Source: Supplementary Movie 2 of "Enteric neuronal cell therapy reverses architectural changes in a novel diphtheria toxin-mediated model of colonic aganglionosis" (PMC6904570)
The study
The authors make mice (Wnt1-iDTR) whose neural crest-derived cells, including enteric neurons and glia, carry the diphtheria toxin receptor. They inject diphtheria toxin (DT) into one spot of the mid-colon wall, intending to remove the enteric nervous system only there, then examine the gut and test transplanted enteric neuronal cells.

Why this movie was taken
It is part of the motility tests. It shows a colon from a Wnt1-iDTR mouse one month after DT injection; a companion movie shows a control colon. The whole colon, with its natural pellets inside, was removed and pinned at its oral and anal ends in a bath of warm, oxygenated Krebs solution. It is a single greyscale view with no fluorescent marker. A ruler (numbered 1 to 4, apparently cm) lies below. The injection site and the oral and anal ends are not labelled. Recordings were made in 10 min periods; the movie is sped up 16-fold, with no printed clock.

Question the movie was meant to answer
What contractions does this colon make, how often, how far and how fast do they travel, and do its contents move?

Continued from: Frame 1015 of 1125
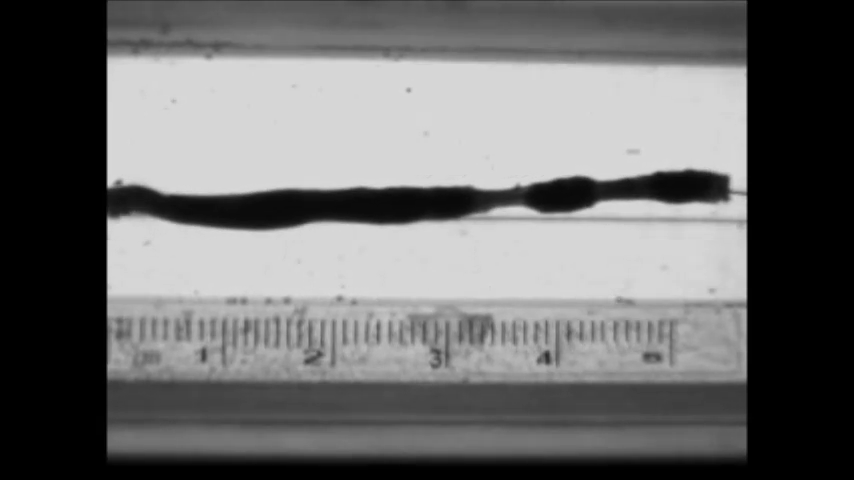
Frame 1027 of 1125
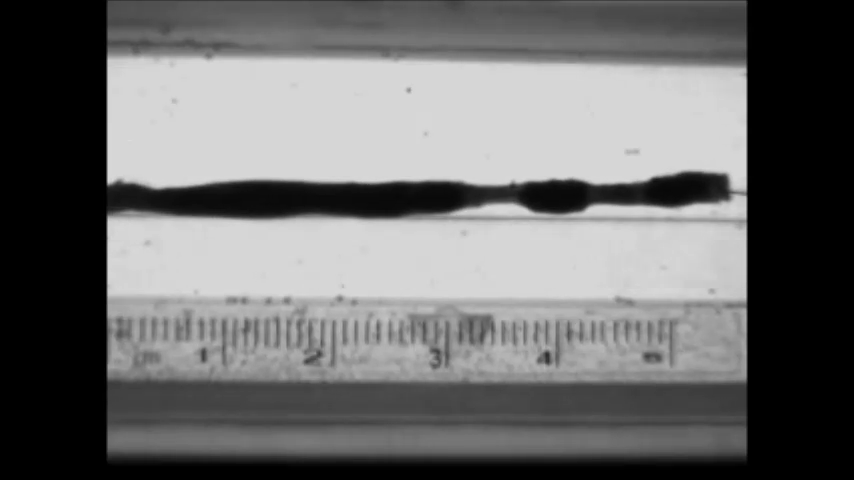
The colon gives up the rest of its last anal jump as the loaded wall changes length rather than squeezing. Over about 6 s, the oral half swings sideways by roughly 1 mm, mostly within some 2 s, passing through straight to a slight bow the other way. Both edges move together and the width near 1.5 cm stays at about 3.4 mm, so no circular ring is driving this. Meanwhile the column's leading end slips nearly 1 mm orally and the first pellet a little less, while the closed segment and the wall between the pellets stretch slightly. Relaxation of the distal muscle after its last pull probably lets them go, and longitudinal shortening in the load or elastic recoil may draw them back.

The shallow waist near 1.9 cm persists without deepening, and no travelling front is visible. Such small movements could arise from muscle and Cajal cells or residual nerves. The closed segment still admits nothing, and the last pellet stays put.

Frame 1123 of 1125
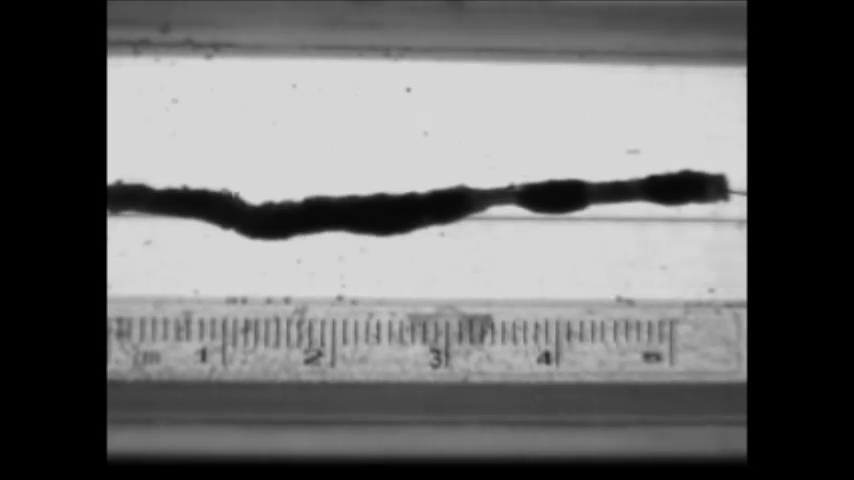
After about 40 s of small length changes and rhythmic distal pulls, the oral wall launches one last strong contraction, roughly 130 s after the previous wave began. Circular muscle carries a step from about 0.9 to 1.3 cm in some 6-7 s, about 0.6 mm/s, with the load ahead swollen to about 4.5 mm. The front does not stop there. In the last 3 s the swelling passes along the load to about 2.4 cm, roughly 3 mm/s, as puckers spread anally and the wall near 1.4 cm buckles sideways, so circular and longitudinal muscle are both active.

The first pellet jerks anally by about 1.5 mm as the step forms, pulled by the shortening wall behind the last pellet, then returns. The leading end begins to creep anally by about 1 mm as the swelling arrives, shortening the narrow segment without opening it.

The recording ends with this wave still running. Over 10 min, oral waves recur at irregular intervals and each one crosses 1.3-1.4 cm, yet the column never enters the narrow segment; the last pellet's early slide is the only lasting advance. Lost inhibitory nerves could explain this, as could the bulky load; without the marked site, the movie cannot decide.

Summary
Circular muscle narrows the colon and longitudinal muscle shortens it. Cajal cells can pace both muscles, and enteric circuits normally coordinate contraction behind a bolus with relaxation ahead of it. This isolated colon began with a loaded column, a narrow empty segment and two pellets. Six contractions travelled anally along the oral part of the load. The first stalled near 1.35 cm for some 50 s, tightened again (frame 151) and then ran to about 2.4 cm. The second crossed with little delay by about 3.4 min (379); as it neared the end of the load, a ring closed behind the last pellet, which slid about 5 mm into the terminal stretch and stayed. Later waves (523–570, 675–765, 850–930 and 1100–1125) also crossed, two of them weakened. Between and during waves, the wall between the two pellets shortened about every 10 s, pulling the first pellet and the load's end anally by 1–2 mm before they slid back. The column's front ended only about 1 mm further anally. I saw no contents pass through the narrow segment.

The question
Propagating contractions began about 80–135 s apart, within the 1–3 min range reported for isolated mouse colon (PMC4021129). Fronts covered the oral centimetre at about 0.3–0.7 mm/s, then ran on to 1.9–2.5 cm, usually faster, at up to 2–3 mm/s. Frames 151–165, 305–361, 545–565, 741–765, 911–925 and 1105–1125 show this best. Distances are minimum estimates because the oral colon leaves view. Almost all displacement recoiled; only the last pellet's slide lasted, and nothing was expelled.

The companion control looks broadly similar: four waves about 140–160 s apart, fronts at roughly 0.2–0.5 mm/s that can also stall and restart, and no expulsion in 10 min. Contents there did fill an empty gap during one wave, which this load never did. Waves passing over stationary pellets are also described in normal colon (PMC4021129). One colon of each kind therefore shows no clear failure of propagation. The same laboratory later reported that focal ablation left transit and the frequency, length and velocity of these complexes unchanged, whereas global ablation abolished them (PMC10954649). The little transit seen here should not be credited to DT from this movie alone.

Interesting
Waves approach 1.2–1.4 cm slowly, sometimes holding there with a deep notch (742, 913), then often run faster beyond it. The control also stalls partway, so resistance of the load is at least as likely as the edge of an ablated patch. I am confident of the pattern, not its cause. Diameter maps of emptied and refilled colons, registered to HuC/D staining and compared with tetrodotoxin, would separate these.

The distal wall pulls rhythmically about six times a minute. At each pull the wall between the pellets shortens while the narrow segment is stretched slightly, so the force comes from the anal side; longitudinal muscle is the likely source. Submucosal Cajal cells fire near 15 per minute in mouse colon (PMC7806270), so the origin of this slower beat is open. Tetrodotoxin, or a blocker of the Cajal-cell chloride channel Ano1, would test it.

The segment ahead of the load shortens and stretches but never visibly opens. Nitrergic nerves normally hold down activity in mouse proximal colon (PMC6416298), so lost inhibition is possible; so is wall that stays narrow because little reaches it. I am confident that it did not open, unsure of its tone. Local pressure, a nitric oxide donor, L-NAME and nNOS staining would test it. The ring behind the last pellet closed within about 2 s of the load contraction's fast run (357–361), which could mean a signal crossed the narrow segment, or that pull triggered distal muscle. It happened once, so confidence is low.

